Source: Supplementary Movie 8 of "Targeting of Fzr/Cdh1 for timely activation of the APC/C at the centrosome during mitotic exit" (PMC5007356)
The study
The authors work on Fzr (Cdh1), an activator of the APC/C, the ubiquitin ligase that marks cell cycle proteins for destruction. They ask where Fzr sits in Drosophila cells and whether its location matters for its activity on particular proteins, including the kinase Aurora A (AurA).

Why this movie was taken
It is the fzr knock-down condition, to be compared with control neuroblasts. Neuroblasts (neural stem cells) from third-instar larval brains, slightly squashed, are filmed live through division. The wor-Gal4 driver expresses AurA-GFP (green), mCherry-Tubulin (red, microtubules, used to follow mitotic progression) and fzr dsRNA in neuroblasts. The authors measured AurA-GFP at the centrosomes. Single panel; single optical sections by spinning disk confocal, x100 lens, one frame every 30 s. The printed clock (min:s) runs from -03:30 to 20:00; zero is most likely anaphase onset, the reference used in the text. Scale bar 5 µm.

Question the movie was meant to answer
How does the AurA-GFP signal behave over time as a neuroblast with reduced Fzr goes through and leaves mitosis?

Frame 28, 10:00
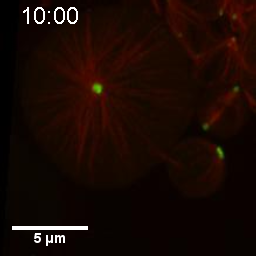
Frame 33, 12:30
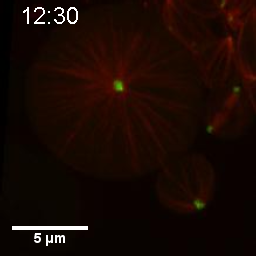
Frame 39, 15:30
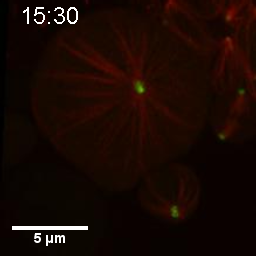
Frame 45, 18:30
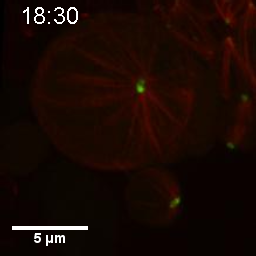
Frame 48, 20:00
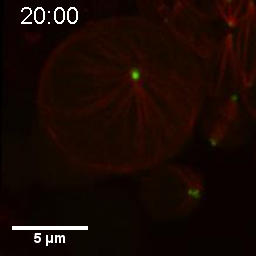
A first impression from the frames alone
The centrosome leaves the apical side, centres, then settles off-axis on a long-lived aster. Seen: the neuroblast centrosome moves inward from the side opposite the GMC from about 07:30, is nearly central by 12:30, then passes to the side facing the mitotic neighbour. It ends well away from the point opposite the GMC, with a large aster throughout. Established: an active apical centrosome normally stays at the apical cortex through interphase. The notes cite fzr RNAi cells in which detached centrosomes stopped nucleating. Inference: this may be a distinct state, an active centrosome that a persistent telophase-like aster centres by pushing or pulling until cortical forces become uneven. The GMC also shifts around the cell, so rotation may account for part of the displacement.

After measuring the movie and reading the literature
Stem cell's microtubule hub drifts inward, stays
In the one filmed fly neural stem cell with reduced Fzr, the centrosome and its large star of microtubules drifted to the middle of the cell after division and had not gone back to the edge 20 minutes later, whereas in three of four comparison cells it made a smaller inward trip and returned, and in the fourth it stayed at the edge.

What could not be tested comes first. There is one fzr RNAi movie, no depth information and no apical marker. So neither the role of Fzr nor true 3D centring can be established.

After a fly neuroblast divides, its centrosome normally sits at the apical cortex, opposite the small daughter (GMC), and stays active in interphase (known). In this cell (1 of 1) it is about 2 µm from the free edge at 01:30 and about 5.5 µm at 12:30, essentially the centre of a cell of 5.7 µm radius, by two edge methods and circle fits. It is still 3.3-4.5 µm from the edge at 19:30. Registration does not explain this, since it also approaches a neighbouring spindle. The movement starts at about 03:00, earlier than the first reader said. The late off-axis position is not secure, because the outline itself shifts. The aster persists but weakens.

The comparison movies narrow the meaning. An inward trip followed by return is seen in 3 of 4: control, to 3.0 µm from the edge at 04:30 and back by 09:30; AurAΔAb, to 3.2 µm at 07:30 and back by 13:30; Spd2-DK, to 1.8 µm at 05:00-06:00 and back by about 13:00. Spd2-WT stays at the cortex. So leaving the cortex in telophase is not peculiar to reduced Fzr. What stands out is the size of the excursion and the missing return, in one cell.

My preferred reading is a prolonged telophase, in which a centrosome shut down late keeps its aster central. This is inference. Slow AurA loss alone does not explain it, because Spd2-DK and AurAΔAb return. Geometry is a serious rival: cells are squashed, the fzr RNAi section is the largest (6.1 µm radius against 4.2 in control), its centrosome was already further from the edge in anaphase, and no nucleus is visible in its plane.

The paper pictures the central centrosome at 15:00 in Fig. 6c and plots only AurA intensity in Fig. 6d and Supplementary Fig. 13. In 2023 apical centrosome detachment was reported in about 21% of fzr RNAi or Spd2-DK neuroblasts, with nucleation lost; detachment also occurs in a few controls (4/68). What is left as new is a single cell in which the centrosome centres while still carrying a large aster. 3D imaging of unsquashed fzr RNAi neuroblasts with Baz, timing the return to the cortex, would settle it.

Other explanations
(1) Squash geometry or out-of-plane tilt, about 30%. Single sections of slightly squashed cells. Section radius follows excursion size: fzr RNAi 6.1, AurAΔAb 5.5, control 4.2 µm. No nucleus is seen in the fzr RNAi cell's plane, unlike control, as if looking along the apical axis. Against: the GMC and centrosome remain in focus and the outline does not shrink during centring. Needs z; cannot be run.
(2) A distinct state, active centrosome with failed apical anchoring, about 13%. For: no return by 20:00. Against: the inward phase is shared by 3 of 4 other movies; no apical marker; movie ends in early interphase; n=1.
(3) Whole-cell in-plane rotation, below 5%: cannot lower the offset from 0.65 R to 0.1 R; may explain part of the changing GMC angle.
(4) Registration or drift, below 2%.

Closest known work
PMC10074082 (EMBO Rep 2023, opened in passages), nearest: the apical centrosome detaches and wanders in interphase in 21.3% of fzr RNAi or Spd2DK-RES neuroblasts, 0 of 29 controls. Same: reduced Fzr, larval neuroblast, centrosome away from the cortex. Differs: theirs lose microtubule nucleation. Left as new: centring within about 10 min of anaphase while a large aster is kept, in one cell.
PMC6138640 (opened in passages): apical centrosome detachment in 4/68 control neuroblasts, and GMCs can move around the neuroblast. Differs: no Fzr, no persistent aster. This base rate weakens any claim from one cell.
PMC7433902 (opened in passages): the active wild-type centrosome stays apical through interphase. Differs: no central position.
PMC10911390 (abstract only): aster positioning in fly embryo explants; not neuroblasts.

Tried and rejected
My first version said Spd2-DK stays within 1 µm of the cortex. That was wrong: a check's nearest-edge values for Spd2-WT and Spd2-DK mostly caught the centrosome's own halo. Remeasured with one outward-ray method, Spd2-DK has an excursion to 1.8 µm (a likely underestimate, because of display contrast). Other failures: script error, empty output, poor circle fits at frames 13-24, wrong object tracked for AurAΔAb (replaced by), mask including neighbours (only edge distance used). A check's late fzr RNAi values use only the left-upper arc, so they overstate nearest-edge distance after centring.

